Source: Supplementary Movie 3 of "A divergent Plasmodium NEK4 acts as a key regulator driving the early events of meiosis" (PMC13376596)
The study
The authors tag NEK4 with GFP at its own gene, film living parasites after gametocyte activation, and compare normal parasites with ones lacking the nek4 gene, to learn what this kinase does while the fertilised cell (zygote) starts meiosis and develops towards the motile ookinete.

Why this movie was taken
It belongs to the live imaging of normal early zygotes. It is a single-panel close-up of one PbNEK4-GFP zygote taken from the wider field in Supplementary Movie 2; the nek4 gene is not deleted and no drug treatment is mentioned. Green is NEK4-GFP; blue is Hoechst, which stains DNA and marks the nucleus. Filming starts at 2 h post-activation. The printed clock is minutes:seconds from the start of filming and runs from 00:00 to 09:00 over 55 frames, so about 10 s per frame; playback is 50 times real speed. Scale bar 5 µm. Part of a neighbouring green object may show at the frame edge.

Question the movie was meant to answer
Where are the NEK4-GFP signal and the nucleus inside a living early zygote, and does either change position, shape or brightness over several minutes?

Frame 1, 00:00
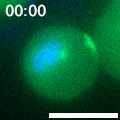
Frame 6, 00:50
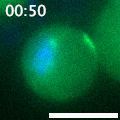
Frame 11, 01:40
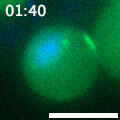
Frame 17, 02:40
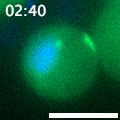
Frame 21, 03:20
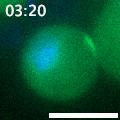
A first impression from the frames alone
The early zygote nucleus swings in bursts and pauses, and the NEK4 focus keeps returning at one nuclear end. Seen: the DNA and its NEK4 focus shift together by about 0.3-0.5 µm within single 10 s steps, pause, and reverse several times (toward the cortical patch by 01:40, back by 02:30, away until 06:00, back by 06:40, away again). Meanwhile the cell outline barely moves. After each loss the focus returns at the same end or shoulder of the DNA. Known: in fission yeast meiotic prophase, microtubules acting on the spindle pole body drive horsetail nuclear movement. Inference: a similar movement led by an organising centre may run in Plasmodium zygotes around meiotic entry. It could help chromosomes pair, or position the nucleus. Microtubules are not labelled and this is one cell.

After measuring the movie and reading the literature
Malaria zygote nucleus rocks with its organising centre
In a just-fertilised malaria parasite the nucleus slides back and forth along the inside of a nearly still cell with a spot of the kinase NEK4 at one end, which the authors already report in this same cell and compare with the horsetail movement of yeast meiosis.

The nucleus of this early zygote really does move. Over nine minutes the DNA slides along the inside of the cell edge, about 1.2 µm from the cell centre, turning so that its long axis follows the edge, and it reverses several times. Typical displacement is 0.16 µm per 10 s, with five of 54 steps at 0.3-0.5 µm, while the cell outline shifts about 0.04 µm. Static objects in the parent field move 0.02-0.03 µm. The NEK4-GFP patch at the cell edge holds its place until about 07:40, so the cell is not simply rotating. When the NEK4 focus is detectable it lies at the same end of the DNA in 32 of 33 frames. Its disappearances may be changes of focal plane.

'Bursts and pauses' does not hold. Steps in this cell have the sizes, lack of clustering and lack of persistence of a random walk along the edge. From this cell alone, active transport cannot be told from agitation.

Other cells give a mixed answer. With EB1-GFP, 14 of 23 moving nuclei keep their direction and focus steps precede nuclear steps in 14 of 17 cells, as expected if the organising centre steers. With NEK4-GFP, 5 of 32 keep direction and the focus leads in 3 of 7. The NEK4 focus is fainter, but the failure counts, and a two-second channel delay could mimic the EB1 lead. Nor does the focus usually face forward: 146 focus-first against 132 focus-last steps with EB1, 41 against 44 with NEK4. My short comparison of wild-type and nek4-ko fields showed no difference (22 and 14 tracks, p = 0.78). It is weak, but it does not support the claim. Microtubule or dynein force and a role in pairing remain untested.

The finding itself is in the paper. Fig. 2a is this cell, traced minute by minute; the text rules out cell rotation, names the MTOC as leader and draws the horsetail comparison. Fig. 3b reports fewer moving nuclei without NEK4, and Fig. 6 proposes dynein. The drug and tubulin experiments were raised in review and deferred. Fission yeast horsetail nuclei run at about 6 µm/min in long continuous tracks, faster and more directed than here. Only the facing and timing details go beyond the paper, and they are tentative. Low interest.

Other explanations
(1) Passive or cytoplasm-driven confined random motion. For: Movie 3 step statistics and MSD exponent 0.95; 27 of 32 Movie 2 tracks not persistent; no wild-type/ko difference in my tracking. Against: 14 of 23 EB1 cells persistent; reduction in nek4-ko in the paper's Fig. 3b. About 25%; not excluded for this cell. (2) Whole-cell rotation or stage drift. Against: still outline and patch; drift about 0.13-0.17 µm over the whole of Movies 2 and 4. About 3%; a tilt at frames 47-50 may add to the last swing. (3) Tracking or focal-plane artefact. DNA area rises from about 600 to 780 px at frames 40-49, and out-of-plane motion may explain focus loss. Against: noise floor 0.02-0.03 µm, though that is measured on objects that do not change shape. About 5% for the movement; likely for much of the focus loss. (4) Pushing as well as pulling at the MTOC: compatible with the best explanation and with; untested.

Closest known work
PMC13376596 (opened): same cell, same movement, same horsetail analogy; what is left over is only kinetic detail. PMC12776498 (preprint, opened in passages): the same, with the stronger wording 'driven by the MTOC'. PMC4831013 (opened): S. pombe horsetail nuclei dragged by the SPB, 6.2 µm/min on average in long continuous runs, slowed to about 2 µm/min by TBZ; here the median net speed is about 1 µm/min at 10 s sampling with no persistent runs in this cell. PMC10499817 (opened in passages): ARK2 foci at putative MTOCs in P. berghei zygotes; no nuclear swinging in the passages read.

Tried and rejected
Burst-pause kinetics tested against a covariance-matched walk: no excess. Orientation-based leading: no bias in Movies 2 or 4, and mean cosine -0.005 in Movie 3. Timing lead: positive in EB1 cells, absent in NEK4 cells, so not general. Persistence: 14 of 23 in Movie 4, 5 of 32 in Movie 2. Channel order from three dual-labelled bodies: inconsistent (green first 0.04, -0.08, 0.40; blue first 0.11, -0.23, 0.12). WT against nek4-ko at 4 hpa: a first pass used a wrong scale for Movie 8 and is discarded; the corrected run found no difference in step rms (p = 0.78) or excursion (0.51 against 0.56 µm, p = 0.73), and some ko tracks move by eye. That clip is 90 s, one field each, threshold-based centroids, zygote identity unknown: too weak to overturn Fig. 3b, but it does not support it either. Nucleus and focus step correlation in Movie 3 is only 0.16 and 0.42 (two axes, 25 pairs), so step-by-step joint movement is weakly shown in this cell.

